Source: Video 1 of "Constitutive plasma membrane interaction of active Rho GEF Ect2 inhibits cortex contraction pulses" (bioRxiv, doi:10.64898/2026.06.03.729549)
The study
The authors express variants of Ect2, a RhoGEF (an activator of the GTPase RhoA) that is mainly nuclear in interphase, in human U2OS osteosarcoma cells. They compare its influence on Rho activity at the cell cortex with that of Lbc-type RhoGEFs such as GEF-H1.

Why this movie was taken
It is the basic comparison of Rho activity in living, adherent interphase cells. Four panels, left to right, as labelled: EGFP control; dN-Ect2 (EGFP-tagged, constitutively active Ect2 lacking its N-terminal autoinhibitory region and nuclear localization signal); a second dN-Ect2 example; GEF-H1 C53R (EGFP-tagged, constitutively active). Only the Rho sensor, mCherry-Rhotekin RBD, is shown; it moves from cytosol to plasma membrane when it binds active Rho. TIRF images the membrane near the glass. Colours are false colour for sensor intensity (no colour scale given; yellow appears to be highest, dark purple lowest). 3 frames per min, clock 00:00 to 18:20 min:sec. Scale bar 20 µm.

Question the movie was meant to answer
How is Rho activity distributed at the cell base over time, and does this differ between control cells and cells expressing either active GEF?

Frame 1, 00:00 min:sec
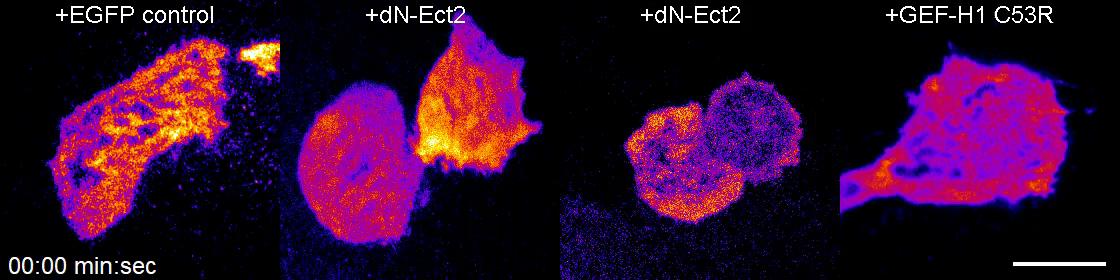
RhoA is a membrane switch: GEFs load it with GTP, GAPs turn it off, and active Rho drives actin assembly through formins and myosin II contraction through ROCK. In interphase, Ect2 sits mostly in the nucleus [PMC3763371], away from cortical Rho, whereas GEF-H1 is normally held inactive on microtubules. dN-Ect2 and GEF-H1 C53R, which cannot bind microtubules [PMC7710677], escape these restraints, so the experiment asks whether two unleashed activators of the same GTPase pattern it differently at the cell base. The Rhotekin RBD sensor reports Rho-GTP by accumulating at the membrane, although cytosolic sensor near the glass adds background.

At the start, the control cell has a mottled, patchy sensor signal across its base. The dN-Ect2 cells differ among themselves: one is fairly even, its neighbour is strongly enriched toward one margin, and in the second pair one cell carries broad zones near opposite margins while its partner is low apart from faint enrichment on its outer margin. These zones suggest regional Rho activation. The GEF-H1 cell is more even, with modest enrichment where its tail joins the body; its small sensor-poor spots are probably places where membrane lifts from the glass or organelles exclude the sensor. Expression and adhesion vary, so brightness alone cannot rank Rho activity between cells, and one frame cannot tell stable zones from moving ones.

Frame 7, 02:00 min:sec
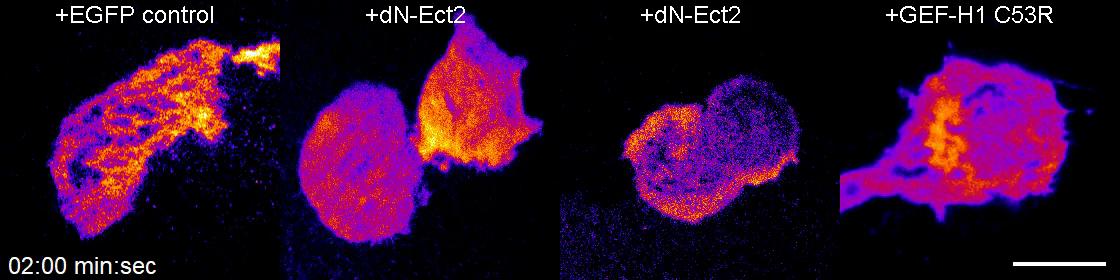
The GEF-H1 C53R cell is activating Rho in bursts, so its even appearance at the start was a lull. Small sensor patches shift along the margin away from the tail, and one in the cell body comes and goes within about 40 s. Then a much larger patch appears on the tail side by 01:40 and is stronger and broader 20 s later. Earlier work in U2OS cells showed that active Rho recruits GEF-H1, amplifying itself within seconds, while myosin II inhibition builds over minutes [PMC7710677]. Such an excitable loop probably operates here too, although GEF and myosin are not imaged. The sensor-poor spots largely persist, making wholesale membrane movement toward the glass a less likely cause.

The first dN-Ect2 pair does the opposite: its cells barely fluctuate, with local sensor changes less than half those of the control cell, whose patches keep rearranging under its own GEFs. Active Ect2 may therefore damp ordinary Rho pulses rather than add to them. In the second pair, the low cell's faint outer-margin signal grows into a band whose strongest part shifts along the free margin toward the junction with its neighbour, while the neighbour's two zones hold. Rho there is both peripheral and slowly moving.

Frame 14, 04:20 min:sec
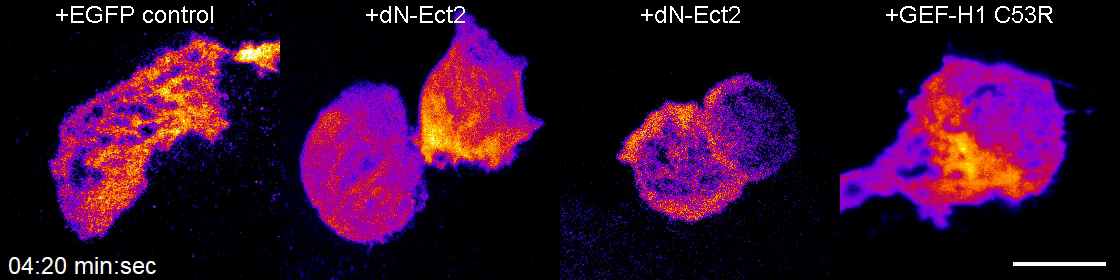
The GEF-H1 C53R cell sustains and relocates its Rho activity instead of simply firing and shutting off. Activity spreads from the original tail-side patch along the nearby margin, then concentrates into an intense focus near the base of the body at 03:40. That focus weakens within 20 s, while the far end of the patch, which had faded, briefly reactivates. This fits local amplification with delayed inhibition, probably myosin-dependent, although activity persists in the region as a whole. The sensor-poor spots stay put as active Rho surrounds them, supporting local exclusion of sensor or membrane.

In the second dN-Ect2 pair, the partner's Rho band travels. It leaves the outer margin, rounds the nearer junction by about 03:40 and spreads up the cell–cell border by 04:20, while the margin behind it goes quiet. The turn is continuous, so the border signal probably belongs largely to the partner's own membrane, although the two membranes cannot be separated there. This is a slow wave confined to the cell edge, quite unlike the central bursts of the GEF-H1 cell. The neighbour's zones and the first pair's zone persist with little fluctuation; control patches rearrange modestly.

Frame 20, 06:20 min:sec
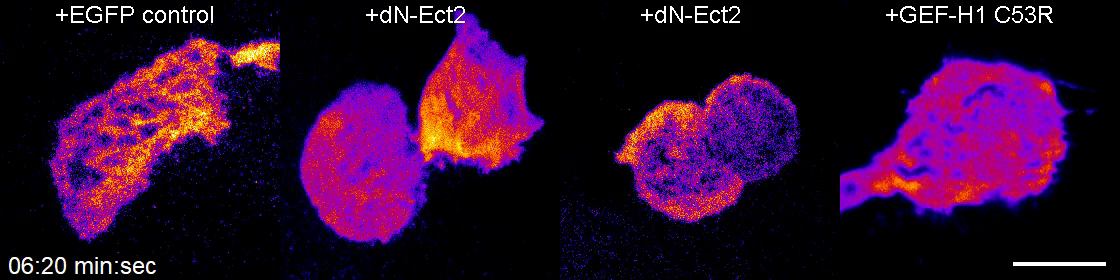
The GEF-H1 C53R cell now shuts off the Rho burst in its body, and activity moves toward the tail. The patch shrinks and breaks up over about 100 s, clearing first from its upper part and lingering around the sensor-poor spots near the lower margin. By 05:20 a focus appears at the tail base, and it strengthens to 06:20 as the body quiets; small patches also appear along the far margin. Inhibition therefore outlasts amplification locally while neighbouring cortex can still fire, as expected of an excitable system. A small protrusion beside the fading patch shortens, possibly through Rho-driven contraction, though myosin is not imaged.

In the second dN-Ect2 pair, the partner's Rho wave sweeps along the border, passes the upper junction by about 05:20 and continues onto the opposite, upper free margin by 06:20. The lower outer margin where it began stays quiet, so this is onward travel in one direction rather than a return of the first band. Its neighbour's upper zone strengthens and lower zone persists. The first pair's strong zone also holds. In the control cell, two foci flare along the concave margin by 05:40, so short-lived Rho activation by its own GEFs continues.

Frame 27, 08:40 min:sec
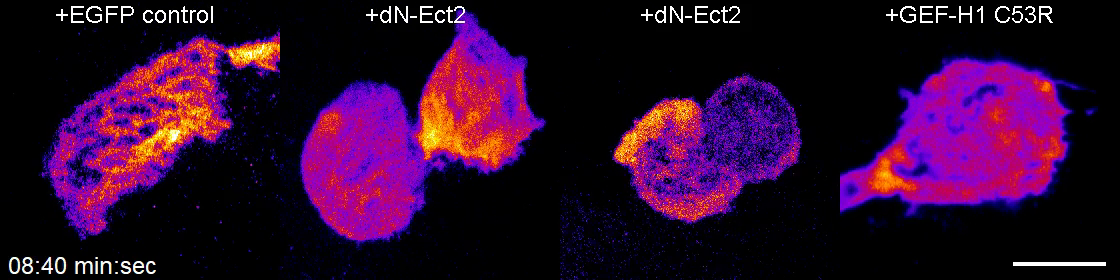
The control cell now mounts a clear local rise in Rho activity. Along its concave margin, sensor gathers into a focus by 07:20, extends as a band by 08:00, peaks around 08:20, then partly contracts towards the focus by 08:40. Nearby sensor-poor spots stay largely in place, so local activation by endogenous GEFs is more likely than wholesale membrane movement. Pulsing is therefore not unique to GEF-H1 C53R. Meanwhile the cell changes shape: its lower lobe narrows and the concave margin in front of the band advances, perhaps because Rho-driven tension behind the edge is coupled to protrusion at it.

In the GEF-H1 C53R cell, the tail-base focus holds, then strengthens abruptly at 07:40–08:00. A separate patch on the opposite margin builds from about 07:00 and largely collapses between 08:20 and 08:40. Distant cortical regions thus fire and recover semi-independently, consistent with local excitability.

In the second dN-Ect2 pair, the partner's Rho wave passes more weakly down its far free margin and reaches the lower outer margin by 08:40, nearly completing a circuit. Its neighbour's upper zone strengthens and its strongest part starts to move the other way, toward that cell's far side. The first pair's zone holds, with far less fluctuation than in the control cell.

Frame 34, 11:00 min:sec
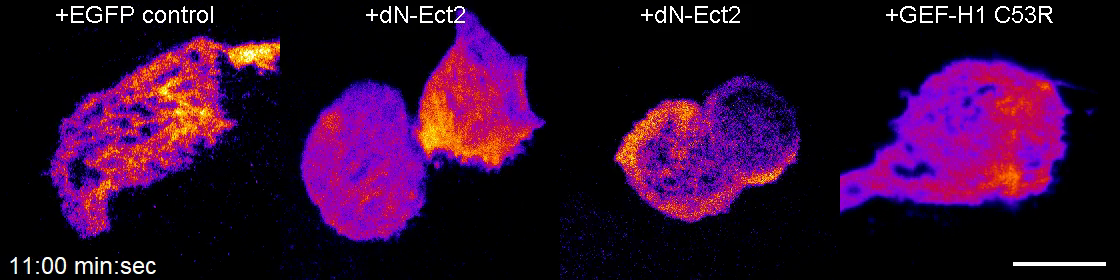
The GEF-H1 C53R cell switches Rho off at its tail base and on across the opposite side of its body. The tail focus fades between 09:00 and 10:20, while an intense patch forms near the lower margin by 09:20, peaks around 10:00, then weakens as activity persists in a band linking it to an upper patch. This overlap suggests that cortex far from the tail had recovered enough to fire, although competition for a shared GEF pool could also contribute.

In the second dN-Ect2 pair, the partner's Rho wave begins a second lap. The band rebuilds on the lower outer margin and moves toward the junction by 11:00, about 9 min after it passed the same place. With a perimeter near 70 µm, that is roughly 7 µm/min. Its neighbour's upper zone does not simply weaken: its strongest part moves along the free margin to the far tip by about 10:20, circulating in the opposite sense. dN-Ect2 margins can therefore host slow, persistent Rho waves, probably through feedback unlike the GEF-H1 burst loop. The first pair's zone stays in place but has lost roughly a third of its displayed signal since the start, against about a tenth elsewhere in that cell.

The control cell's marginal band breaks up, with activity shifting inward and flickering around persistent sensor-poor spots, consistent with endogenous, short-lived Rho activation.

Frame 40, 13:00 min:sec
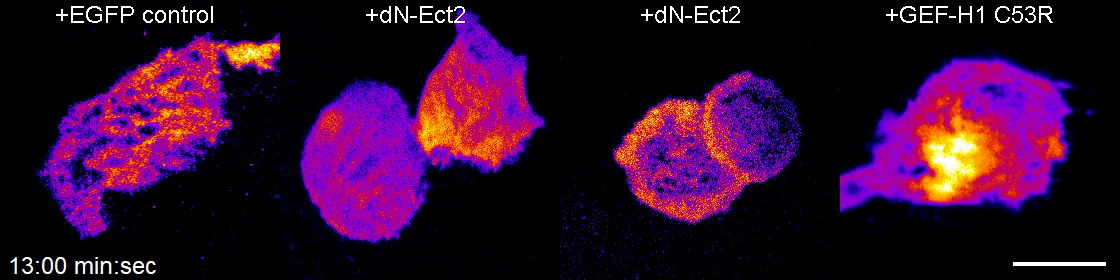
The GEF-H1 C53R cell primes and then ignites its strongest Rho burst so far. As the far-side band fades, weaker activity shifts along the lower margin toward the tail over about a minute and settles beside the large sensor-poor spot by 12:20. It then flares inward, growing from about 10 µm across at 12:40 to 15–18 µm by 13:00 while intensifying beyond the display range. This slow start and abrupt rise suggest a threshold: active Rho probably recruits GEF-H1 faster than inhibition can build, and neighbouring cortex is drawn in. This region fired early and was quiet by about 06:00, so it has evidently recovered. The large spot shrinks on the burst side, so local membrane approach to the glass may contribute slightly, but the surrounding rise is far broader. Over the same two minutes, a sensor-poor protrusion begins to fill the angle between tail and body, so the cell extends an edge where Rho is low.

In the second dN-Ect2 pair, the partner's second wave rounds the lower junction near 12:00 and runs up the cell–cell border by 13:00, following the same path and direction as the first. Its neighbour's activity extends from the far tip toward the lower margin. The first pair's zone persists, and control patches keep rearranging without a comparable burst.

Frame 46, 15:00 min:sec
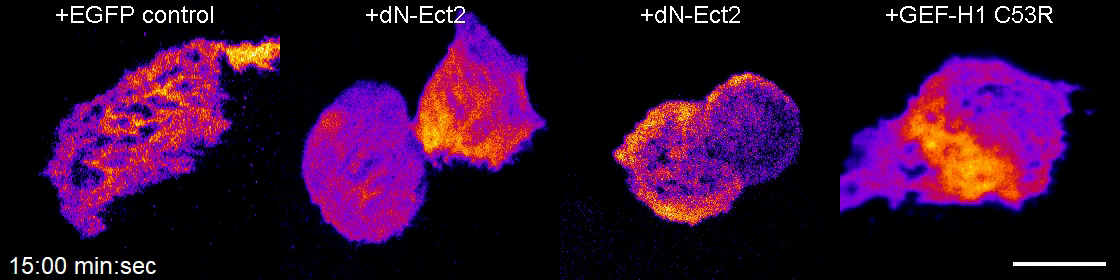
The GEF-H1 C53R cell spreads its Rho burst and then begins to shut it down. The burst peaks around 13:20 at about 240 µm² and expands toward the upper margin. Its outer edge advances a few micrometres away from the tail while the tail-facing edge clears, and by 15:00 a dimmer oblique band crosses the body. The net shift is only 3–4 µm, so activation probably recruits some fresh cortex ahead while delayed inhibition, perhaps through myosin, dims the whole zone; it is more a fading burst with drift than a sustained travelling wave. The large sensor-poor spot partly broadens again as activity leaves, so its earlier shrinkage could reflect Rho signal filling in as much as membrane approach. The far-margin patch also fades. Beside the tail, the sensor-poor protrusion keeps spreading, away from the burst.

In the second dN-Ect2 pair, the partner's wave moves from the border to the upper junction by about 14:00 and onto the upper free margin by 15:00, repeating the first lap about 9 min later. That repetition makes a slow circulating wave far more likely than two alternating zones. Its neighbour's lower zone strengthens as activity travels round from its far side, the opposite sense. The first pair's zone persists, and control patches keep rearranging.

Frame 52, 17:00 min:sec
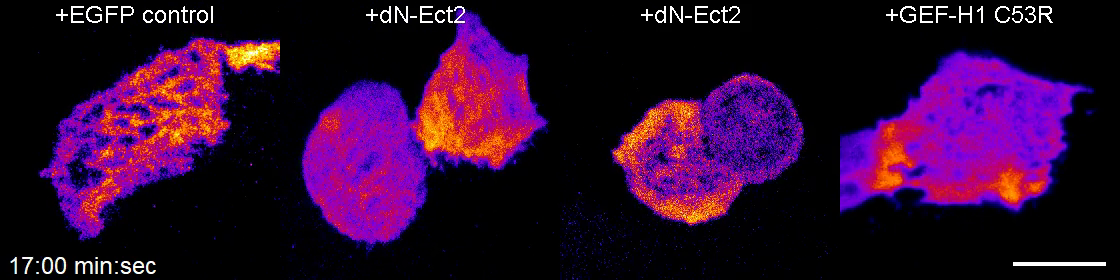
The GEF-H1 C53R cell ends one Rho burst and ignites cortex beside its tail. The oblique band narrows after 15:20, with its body-facing edge receding, and splits by 16:00. The upper fragment dies out, while the lower one runs along the lower margin away from the tail and condenses into a focus by 16:40. As the body quiets, small patches appear around the tail-side sensor-poor spot at 16:40 and merge into an intense strip by 17:00. Much of this cortex lay just outside the large burst and had been quiet since about 10:40, so it had roughly six minutes to recover. The cell also reshapes: the protrusion above the tail finishes filling the tail–body angle by 16:00, while a sensor-free gap opens at the lower margin near the tail base. The edge has probably retracted or lifted there, perhaps pulled by contraction after the burst, but neither force nor myosin is imaged.

In the second dN-Ect2 pair, the partner's wave passes along its upper margin and weakly down the far free margin, repeating the faint stretch of the first lap; the border is not yet due. Its neighbour's lower zone peaks near 15:40 and its strongest part then edges onward. The first pair's zone persists. Control patches strengthen modestly toward the concave margin, without a comparable burst.

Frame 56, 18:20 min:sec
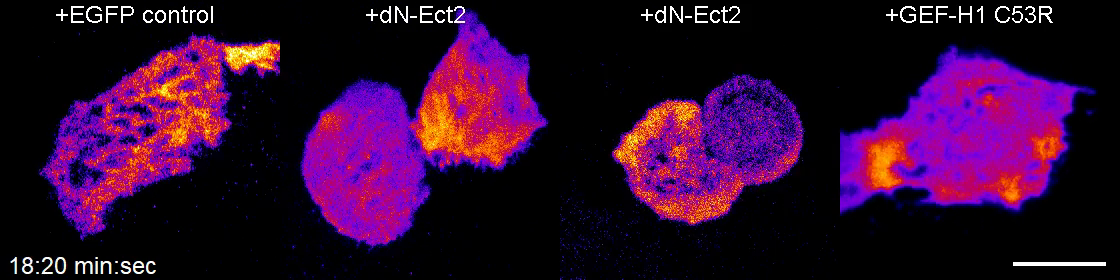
The GEF-H1 C53R cell now keeps several Rho-active sites going at once, each on its own schedule. The tail-base strip thickens into a compact patch that stays strong to 18:20, and the lower-margin focus also persists. Between them, a marginal band links up by 18:00 and is largely gone 20 s later. The far margin lights by 17:40, dips, then strengthens, while small patches appear around the upper sensor-poor arc. Neighbouring cortex therefore probably differs in its balance of amplification and recovery. The protrusion above the tail and the gap below it both remain.

In the second dN-Ect2 pair, the partner's wave reaches the lower outer margin for the third time, regaining sensor there from about 17:40. It arrives along the far free margin, about 9 min after the previous arrival, so a wave circling in a constant direction explains all three visits without requiring border activity just beforehand. Its neighbour's lower zone weakens as its far tip brightens again. The first pair's zone persists, still with little fluctuation. The control cell briefly flares at two foci around 17:40.

Overall, dN-Ect2 gives either a quiet, stable pattern or slow waves along the cell edge, whereas GEF-H1 C53R gives local bursts that invade the centre. Only one GEF-H1 cell is shown, and control cortex pulses too.

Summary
RhoA cycles between GTP-bound and GDP-bound states under GEFs and GAPs, and the Rhotekin RBD sensor reports Rho-GTP at the basal membrane. The GEF-H1 C53R cell changed most. It was nearly even at 00:00, built a body focus by 03:40, and cleared it by 06:20. Far-side cortex fired around 10:00. A large burst ignited near 13:00, spread to about 240 µm², became an oblique band by 15:00 and collapsed by about 16:40, and several separate sites were active at 18:20. Cortex that had gone quiet fired again, which fits local amplification with delayed inhibition, probably GEF-H1 recruitment opposed by myosin [PMC7710677]; neither was imaged. The dN-Ect2 cells did two other things. The first pair barely fluctuated, keeping one zone beside the neighbour that slowly dimmed. In the second pair, a Rho band circled the partner's edge in one direction, about 9 min per lap (roughly 7 µm/min), while its neighbour's activity moved the opposite way. Control patches rearranged throughout, with a clear marginal rise near 08:20, so endogenous regulators also produce Rho dynamics.

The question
Largely answered for these cells. Control cortex carried scattered, shifting patches, clearest at 07:20–08:40. dN-Ect2 did not add bursts: local sensor fluctuation in the first pair was about a third of control's, suggesting that active Ect2 suppresses ordinary pulses, and in the second pair activity ran slowly along the margin, passing the same place near 02:00, 11:00 and again from about 17:40. GEF-H1 C53R produced large bursts that also invaded central cortex, at 03:40–04:20 and 13:00–15:00, with local fluctuation about twice control's. The two GEFs therefore differ in position, timing and mode. One GEF-H1 cell and unknown expression levels, adhesion and display scaling prevent generalisation or ranking of total activity. TIRF also shows only the base, and the GEF signal is absent here.

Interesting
First, the second pair's wave keeps its direction for two laps and starts a third. Confidence is high for circulation and low for the cause. The partner's footprint shifts by about 1–2 µm with the band, so cell rocking may add to the signal; a membrane reference marker would test this. The study's companion two-colour movie makes simple Ect2 self-recruitment less likely: GEF-H1 and Rho rise together, whereas Ect2 and Rho occupy largely opposite sides of a cell. A delayed inhibitory loop is a guess; acute Ect2 recruitment with ROCK or myosin inhibition would probe it.

Second, the first pair's strongest zone stays beside its neighbour while dimming by about a third. Contact could stabilise it, but uneven adhesion could do the same. Confidence is low; compare single cells, new contacts and cells on micropatterns.

Third, the GEF-H1 C53R cell does not shrink: from about 10:40 it extends a sensor-poor protrusion between tail and body, growing about 8% in footprint by 16:00, while a gap opens at the lower margin from 15:00. Strong Rho in the body may redistribute tension so one edge retracts as another extends. Confidence is good for the shapes and low for the cause. Imaging myosin II with traction forces, then inhibiting ROCK, would test this.

